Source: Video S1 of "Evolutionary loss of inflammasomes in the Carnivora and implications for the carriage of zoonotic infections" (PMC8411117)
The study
The authors compare inflammasome and cell death pathways in Carnivora with those of mice, using dog cells as the model carnivore. They infect macrophages with Salmonella Typhimurium or treat them with the NLRP3 activator nigericin, and measure cell death and IL-1β release.

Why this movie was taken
It is the live-imaging part of the infection experiments. Wild-type DH82 cells, a canine malignant histiocytic macrophage-like line, were infected with S. Typhimurium at a multiplicity of infection of 50. Images are bright-field, taken on a confocal microscope; there is no fluorescent marker and there is a single panel. The medium was not replaced during filming, so that the field of view was kept. The paper states one image every 5 min over 24 h, but this file has only 121 frames, so the real interval between frames and the span covered are unsure. No clock or scale bar is visible in the first and last frames.

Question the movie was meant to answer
Do the shape, size and integrity of dog macrophage-like cells change during Salmonella infection, and if so, how and when?

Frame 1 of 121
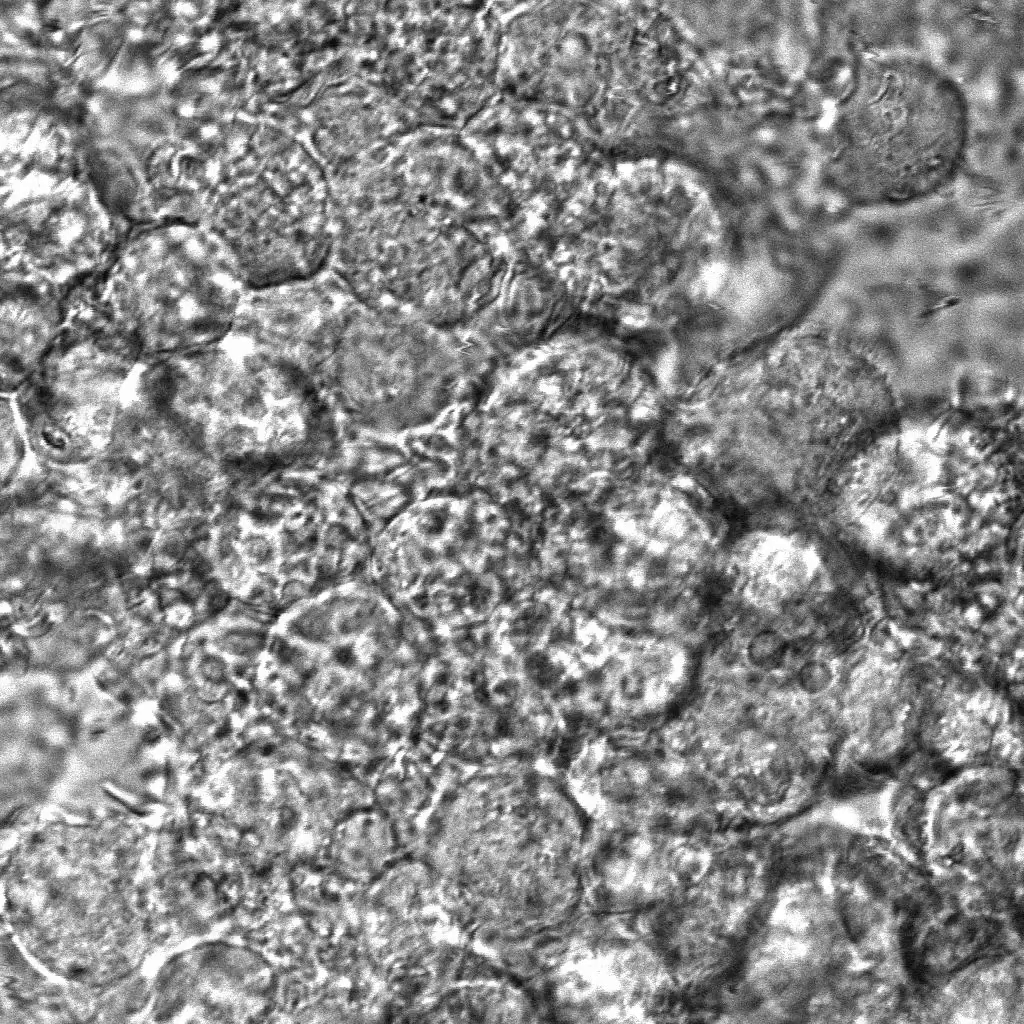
These dog macrophage-like cells are packed into a crowded, overlapping layer, and most still look whole, with continuous rounded borders and cytoplasm full of granules and vesicles. Such contents fit a phagocyte rich in endosomes, lysosomes and lipid droplets, though bright-field contrast cannot tell these apart. Short, thin rods in the cell-free gaps are probably Salmonella; bacteria inside the cells cannot be distinguished from their granules.

Macrophages normally engulf bacteria, while Salmonella also forces entry and survives in vacuoles using its type III secretion systems. In mouse macrophages, flagellin and secretion-system proteins that reach the cytosol trigger NAIP–NLRC4, which activates caspase-1. Caspase-1 matures IL-1β and cleaves gasdermin D, whose pores cause swelling and lysis, often within an hour or two. Dogs carry an unusual caspase-1/caspase-4 fusion gene, so this pathway may not run the same way. The movie tests whether infected cells swell, bleb, shrink or persist, and how quickly.

The population is already mixed: a few cells are paler, smoother and finely grained, and two small clear spheres lie against one cell, possibly vacuoles or blebs. The paler cells could be early casualties or simply lie at another focal depth, and without a membrane dye one frame cannot decide.

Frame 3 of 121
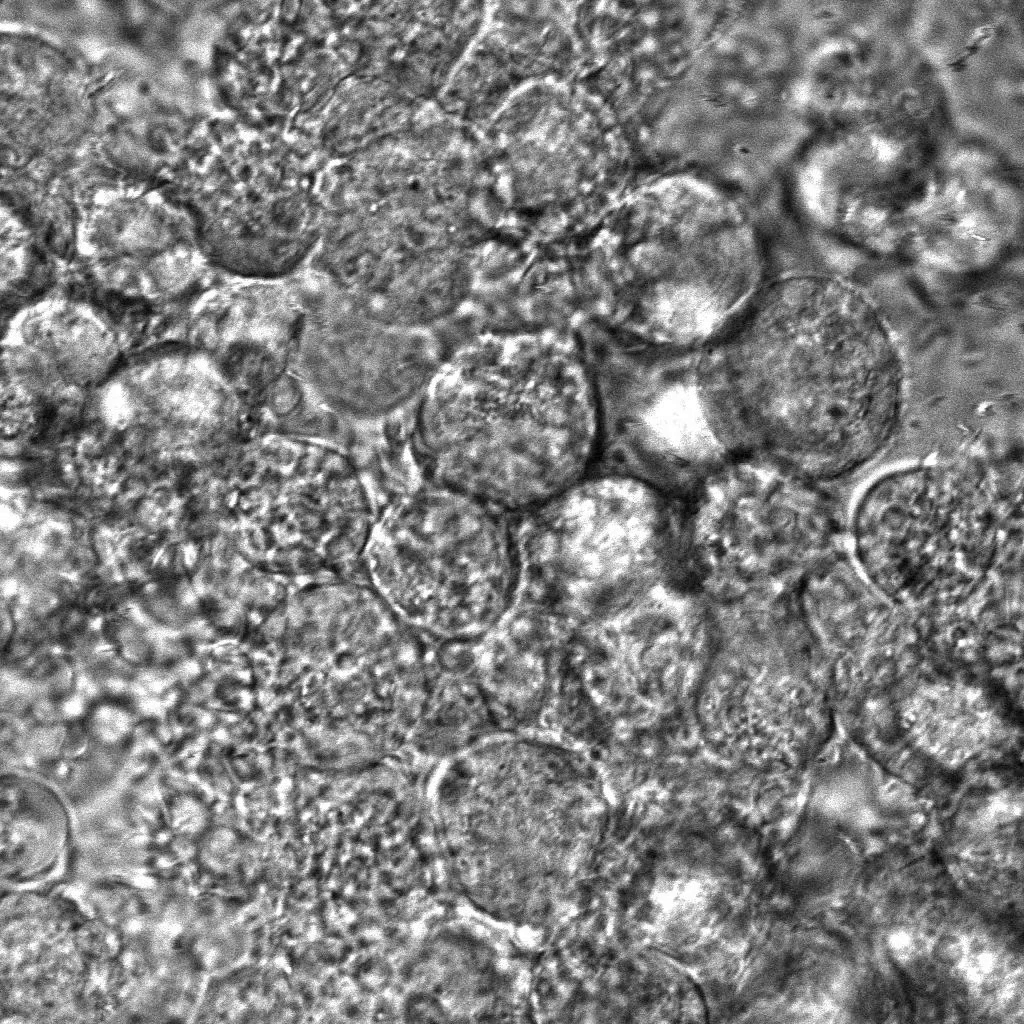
The macrophages are moving and rearranging rather than dying. Beside the open gap, neighbours that had overlapped now sit apart as separate rounded cells, and a new cell-free space has opened between them. Two bright, highly refractile cells have replaced the single round cell in that gap. DH82 cells attach loosely, so active crawling, weakened adhesion and passive drift could all contribute, and some borders may look sharper because the focus shifted. Rounding could also be an early stress response, but nothing here separates that from ordinary movement.

No cell in view clearly bursts or collapses. One of the pale, finely grained cells flagged earlier persists with little change, so paleness alone does not mean imminent lysis. The two small clear spheres are no longer visible at their earlier site, which argues against a stable, growing bleb there. Rods in the medium change position quickly, fitting swimming Salmonella that keep the cells exposed to new encounters.

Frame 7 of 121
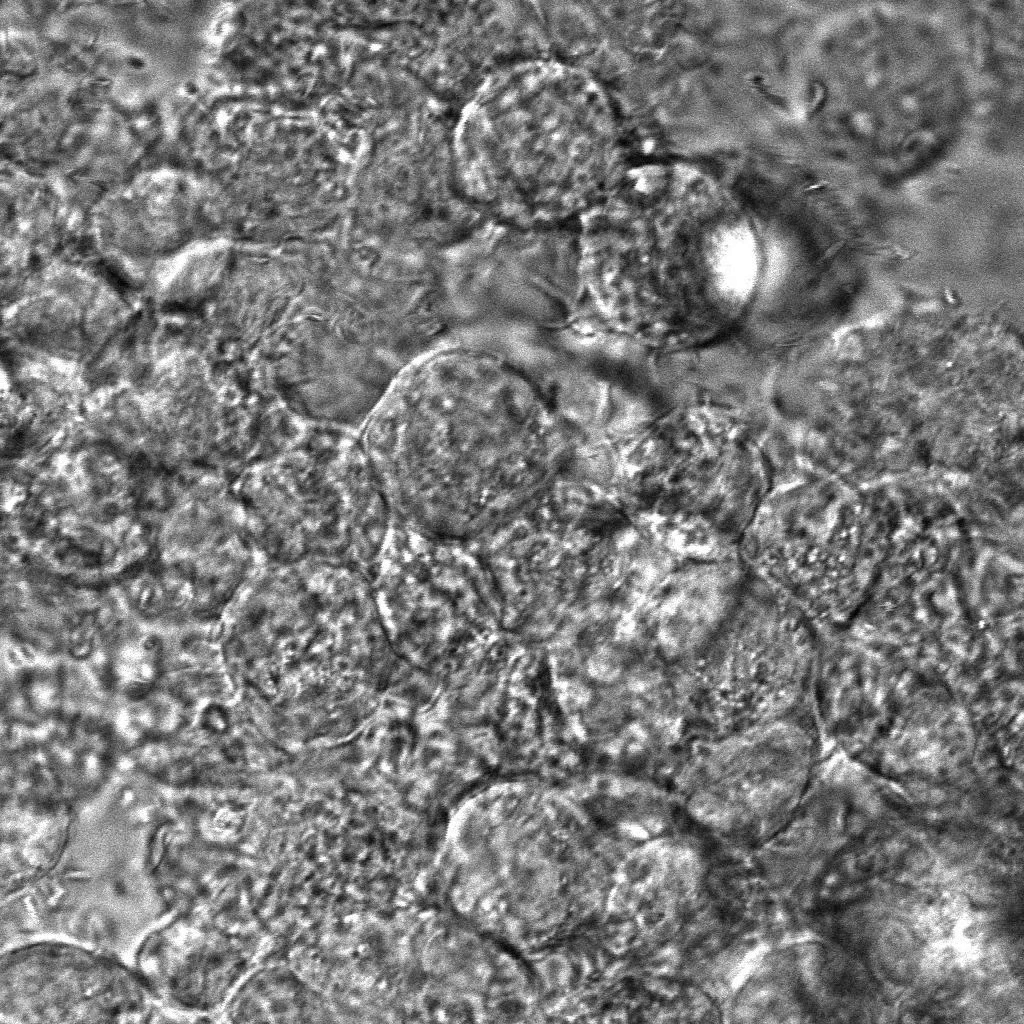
At least one macrophage has moved from rearrangement into swelling. The large cell beside the open gap, already pale and evenly fine-grained when the interval began, widens by about a fifth within three frames. Water entering and diluting the cytoplasm would do this, though flattening would too. Its outline is still rounded while it swells, but by now only a ragged granular patch lies there, without a clear border. This may mark membrane failure and collapse, although flattening or a focus shift could also hide the edge.

A second rounded cell nearer the centre enlarges slightly, by well under a tenth, and becomes finer-grained, but keeps its border. Many neighbours remain coarsely granular and intact, so the response is not synchronous.

My earlier view that these cells were only rearranging now looks incomplete, since the first cell's rounding probably preceded this swelling. The sequence resembles lytic death, in which ions and water enter through a leaky membrane, but shape alone cannot identify gasdermin pores or the pathway upstream.

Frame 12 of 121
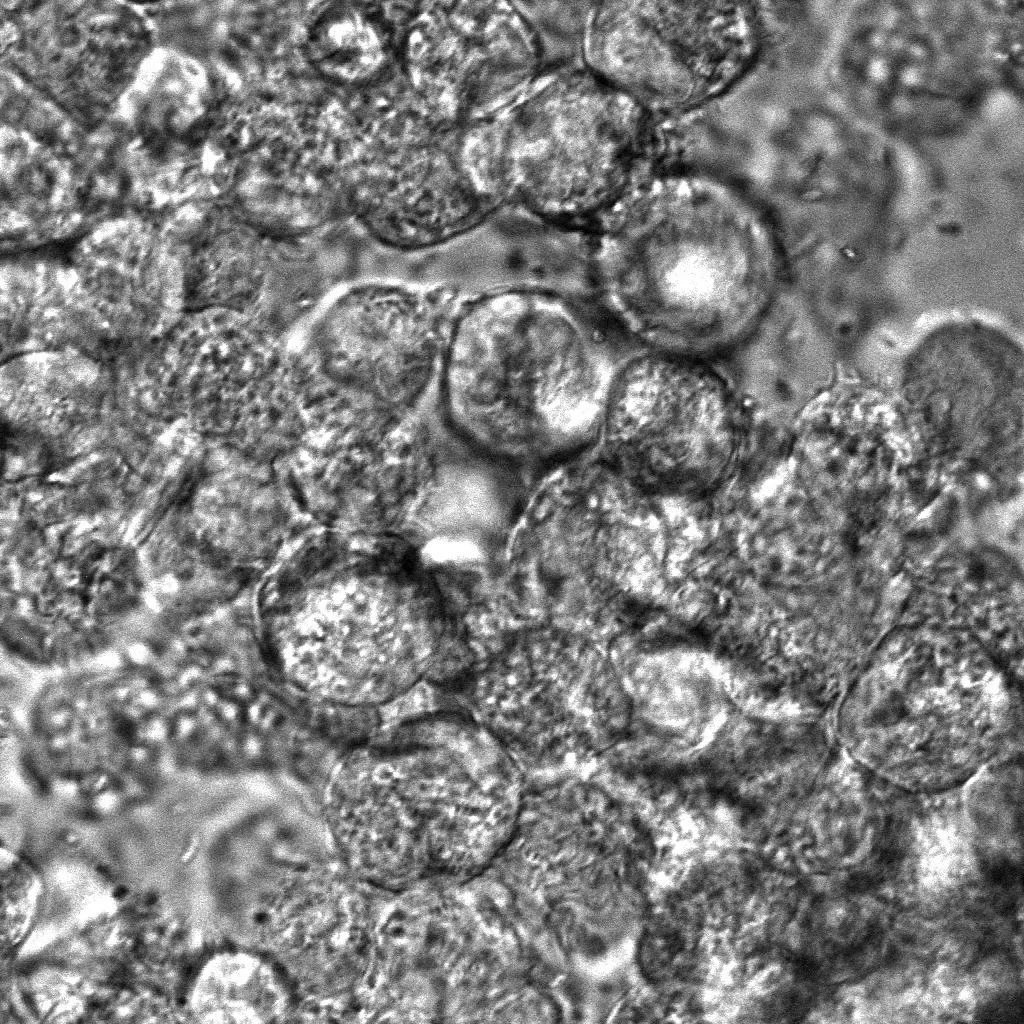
Swelling has not visibly carried the central macrophage through to lysis: the large rounded cell there changes apparent width back and forth by up to about a sixth, but keeps a continuous border throughout. Its interior becomes more uneven, with paler areas that could be the nucleus, a vacuole or an overlapping neighbour. Such fluctuation fits changing cortical tension, movement or a different optical section better than steady water entry through a failing membrane.

The swollen cell beside the open gap does not come back at its former size. In the very next frame a pale, smooth, rounded body about a quarter narrower lies there, with a second pale body against it and Salmonella rods lying across it. It could be a shrunken remnant with a persisting outline, or a neighbour moved into its place, so that cell's fate stays open. An unbroken rim on so pale a body does not show that its membrane is sealed.

Below the central cell, a coarsely granular neighbour is compact, then broadens one frame later, so some cells probably still remodel actively. By the end, many cells look rounder and more separated. Weakened adhesion may contribute, but the thicker borders indicate a focus shift, so this is not yet evidence of synchronous death.

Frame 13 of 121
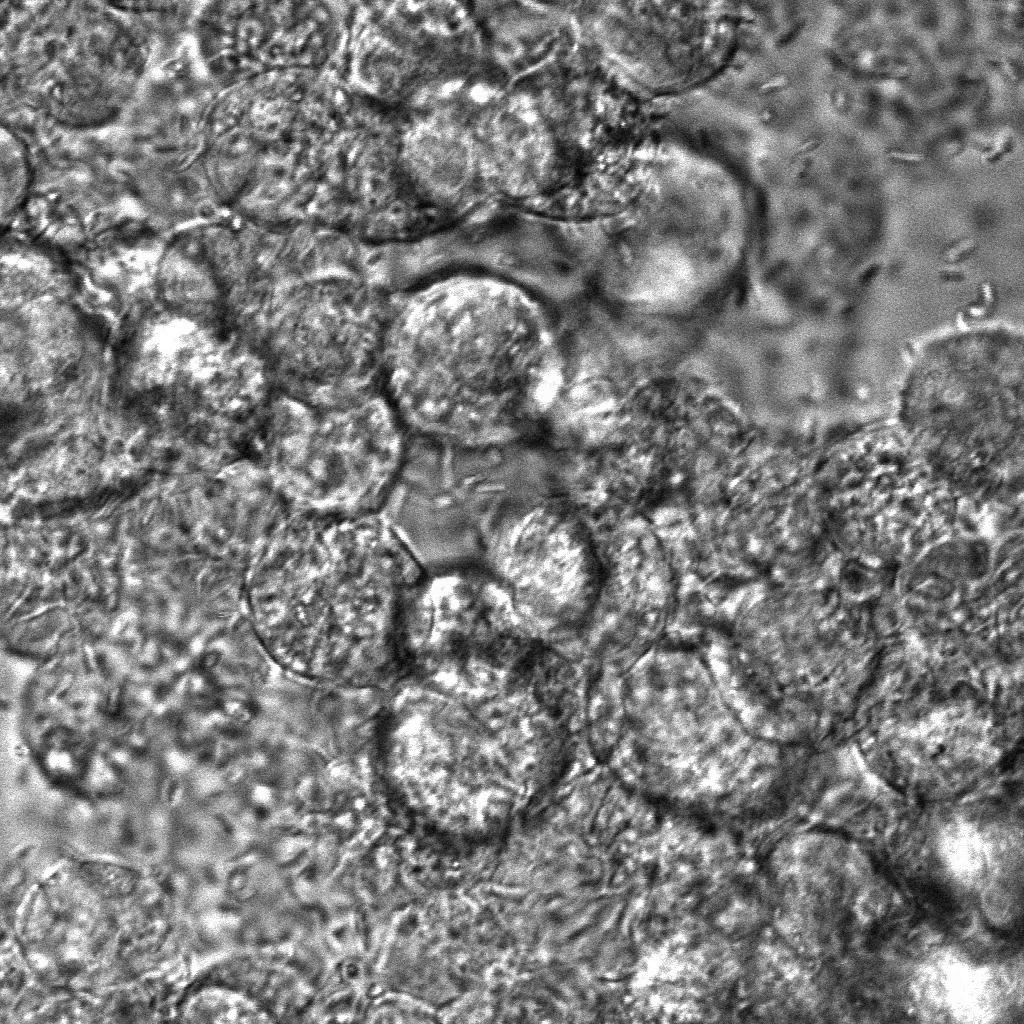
The macrophages have shifted sharply within one interval, still without a clear burst. Around the central gap, rounded cells have changed position and contacts so much that I cannot follow each one with confidence. Most, including the large granular cell below the gap, keep continuous borders. Crawling, loosened adhesion and passive drift could all contribute, and the focal plane has clearly changed too. The compact, dark-edged cell right of the central one has given way to granular material without a clear outline, but displacement or defocus explains that as well as lysis does.

Salmonella are now plain: many short rods lie in the central and right-hand gaps, and several cluster at the edge of the pale, fine-grained cell on the right. That cell has kept its size and border, so close bacterial contact has not yet visibly ruptured it. The bacteria are probably multiplying in the unchanged medium, but sharper focus alone could reveal more of them.

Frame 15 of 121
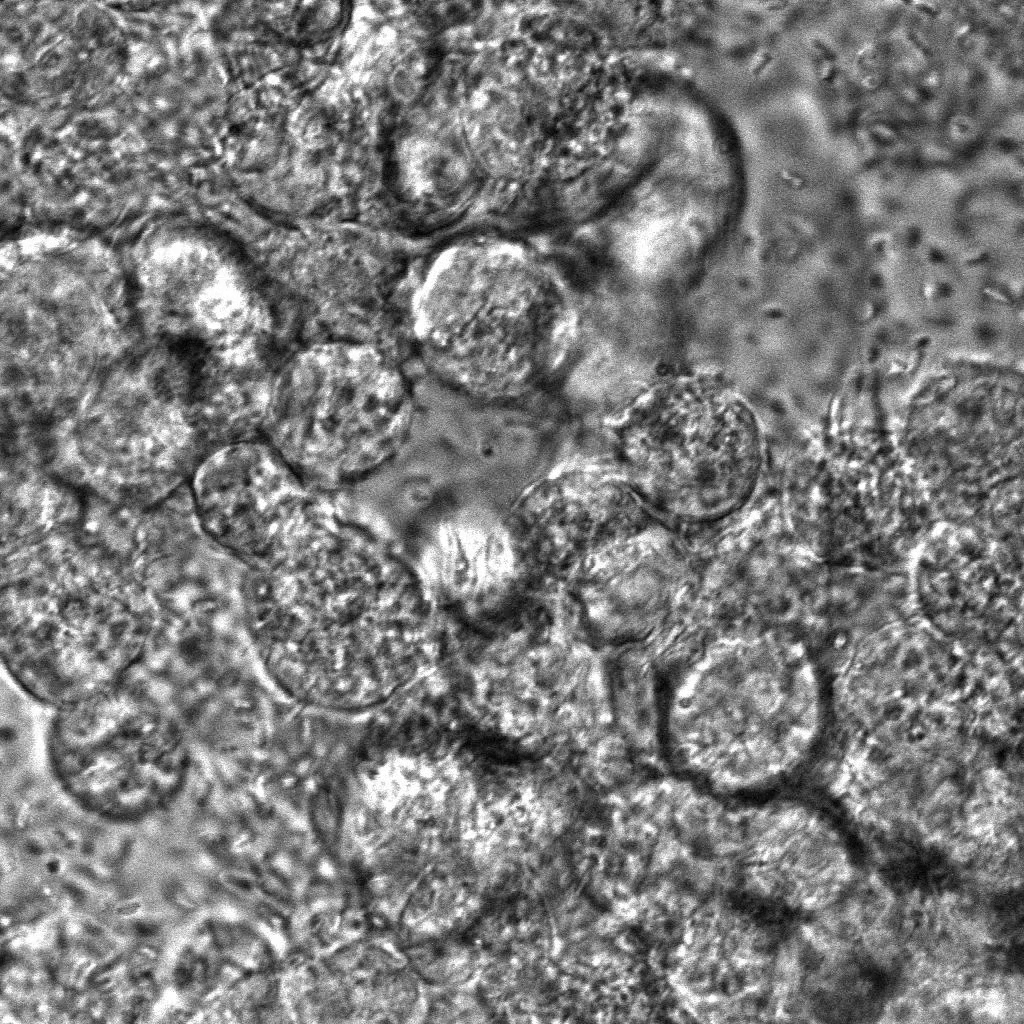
The macrophages are still detaching and shifting against one another, and most stay intact. The coarsely granular cell below the central gap broadens slightly over the two intervals, yet keeps a continuous border and dense granules. By the end, a smooth granular lobe adjoins its upper-left edge. This could be a protrusion, a large bleb or an overlapping neighbour, so it does not establish membrane damage.

Right of the gap, a compact granular cell is again sharply outlined where I had seen only borderless material. This favours displacement or defocus over lysis there. Farther below, a bright, refractile sphere appears and is followed by a granular rounded cell nearby. A rounded cell moving through the focal plane would explain that better than rapid death and recovery.

Salmonella remain scattered through the open medium, and the pale cell they touched persists. Exposure therefore continues without synchronous lysis, though internal infection and slow membrane leakage remain invisible here.

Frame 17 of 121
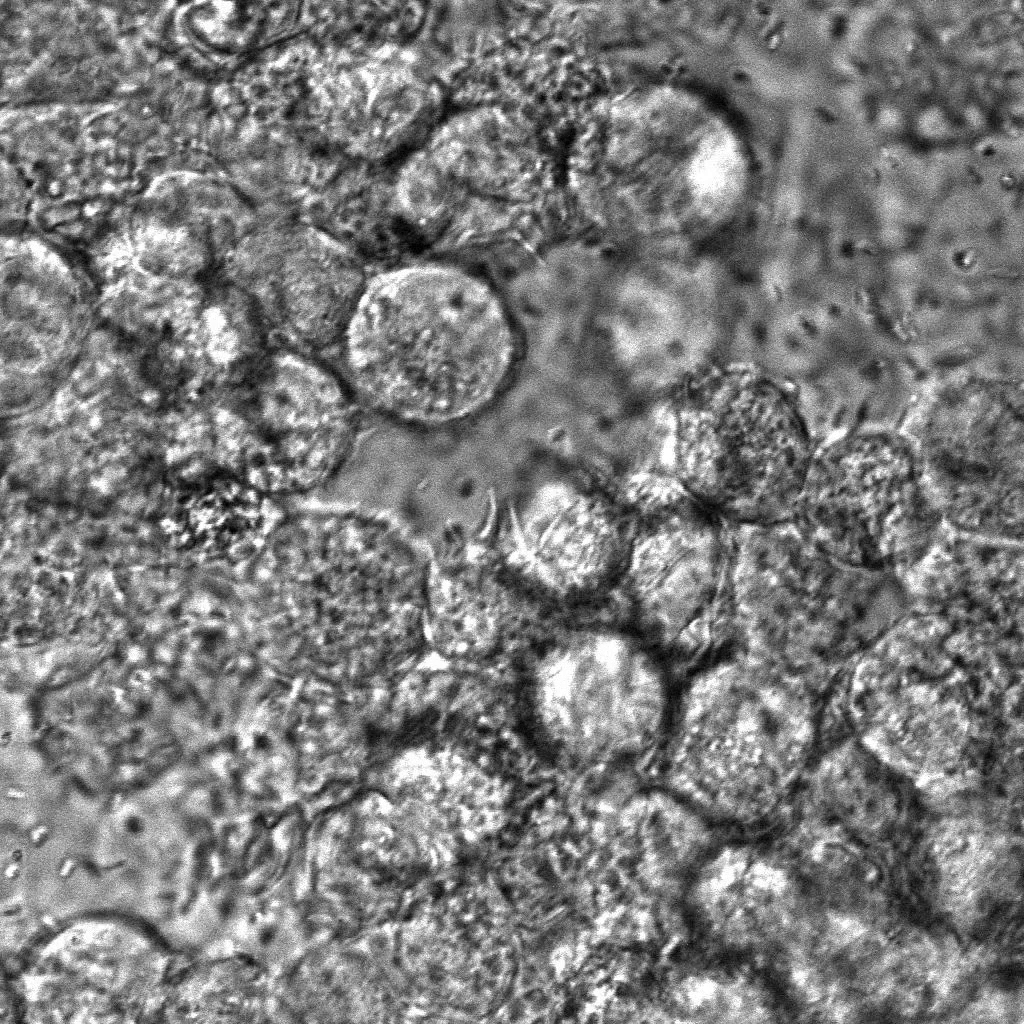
The macrophages keep rounding and loosening from one another, and most remain whole. The cell above the central gap moves away from its former right-hand neighbours over two intervals, but its size rises and falls only slightly and its border stays continuous, so this is not sustained swelling. Below the gap, a bright, rounded cell comes into view between neighbours, probably lifting off or being pushed above the layer, although focus adds to its brightness.

The possible casualty is beside the large granular cell. Within one interval the smooth lobe at its upper-left edge disappears, and a small clump of dense granules sits there through the current frame, while the large cell persists. If the lobe was a separate neighbour, it may have condensed or lost its membrane and left its contents behind; debris drifting in would look similar.

Salmonella rods remain in the open medium, so exposure continues without synchronous lysis.

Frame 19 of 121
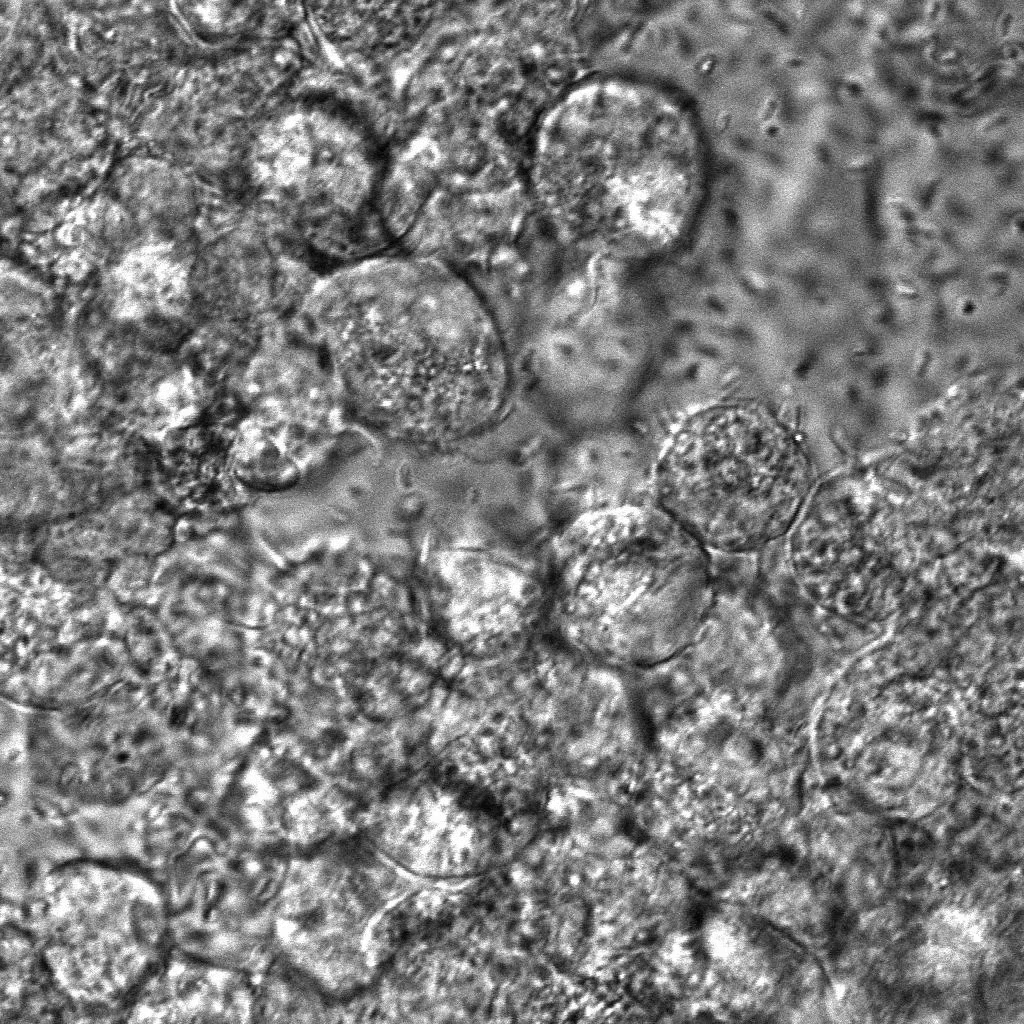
At least one macrophage is now swelling while its neighbours hold their size. The small cell below the central gap, right of the bright rounded one, keeps a recognisable interior, with granules on one side, a smooth pale zone on the other and a straight streak between. Its diameter grows by roughly a third or more in the last interval. Water entry could dilute the cytoplasm and leave organelles to one side, although optical sectioning may exaggerate the growth. Its continuous border means it has not burst.

The cell above the gap broadens modestly in the first interval and stays broad, its granules gathered toward the gap, so spreading or early swelling are both possible. The refractile cell loses its rounded outline within two intervals; flattening, displacement or lysis could explain that.

The dense granule clump persists, favouring remains of a dead cell over passing debris. Short rods or projections fringe the compact granular cell, probably adherent Salmonella or filopodia, yet it remains round and intact.

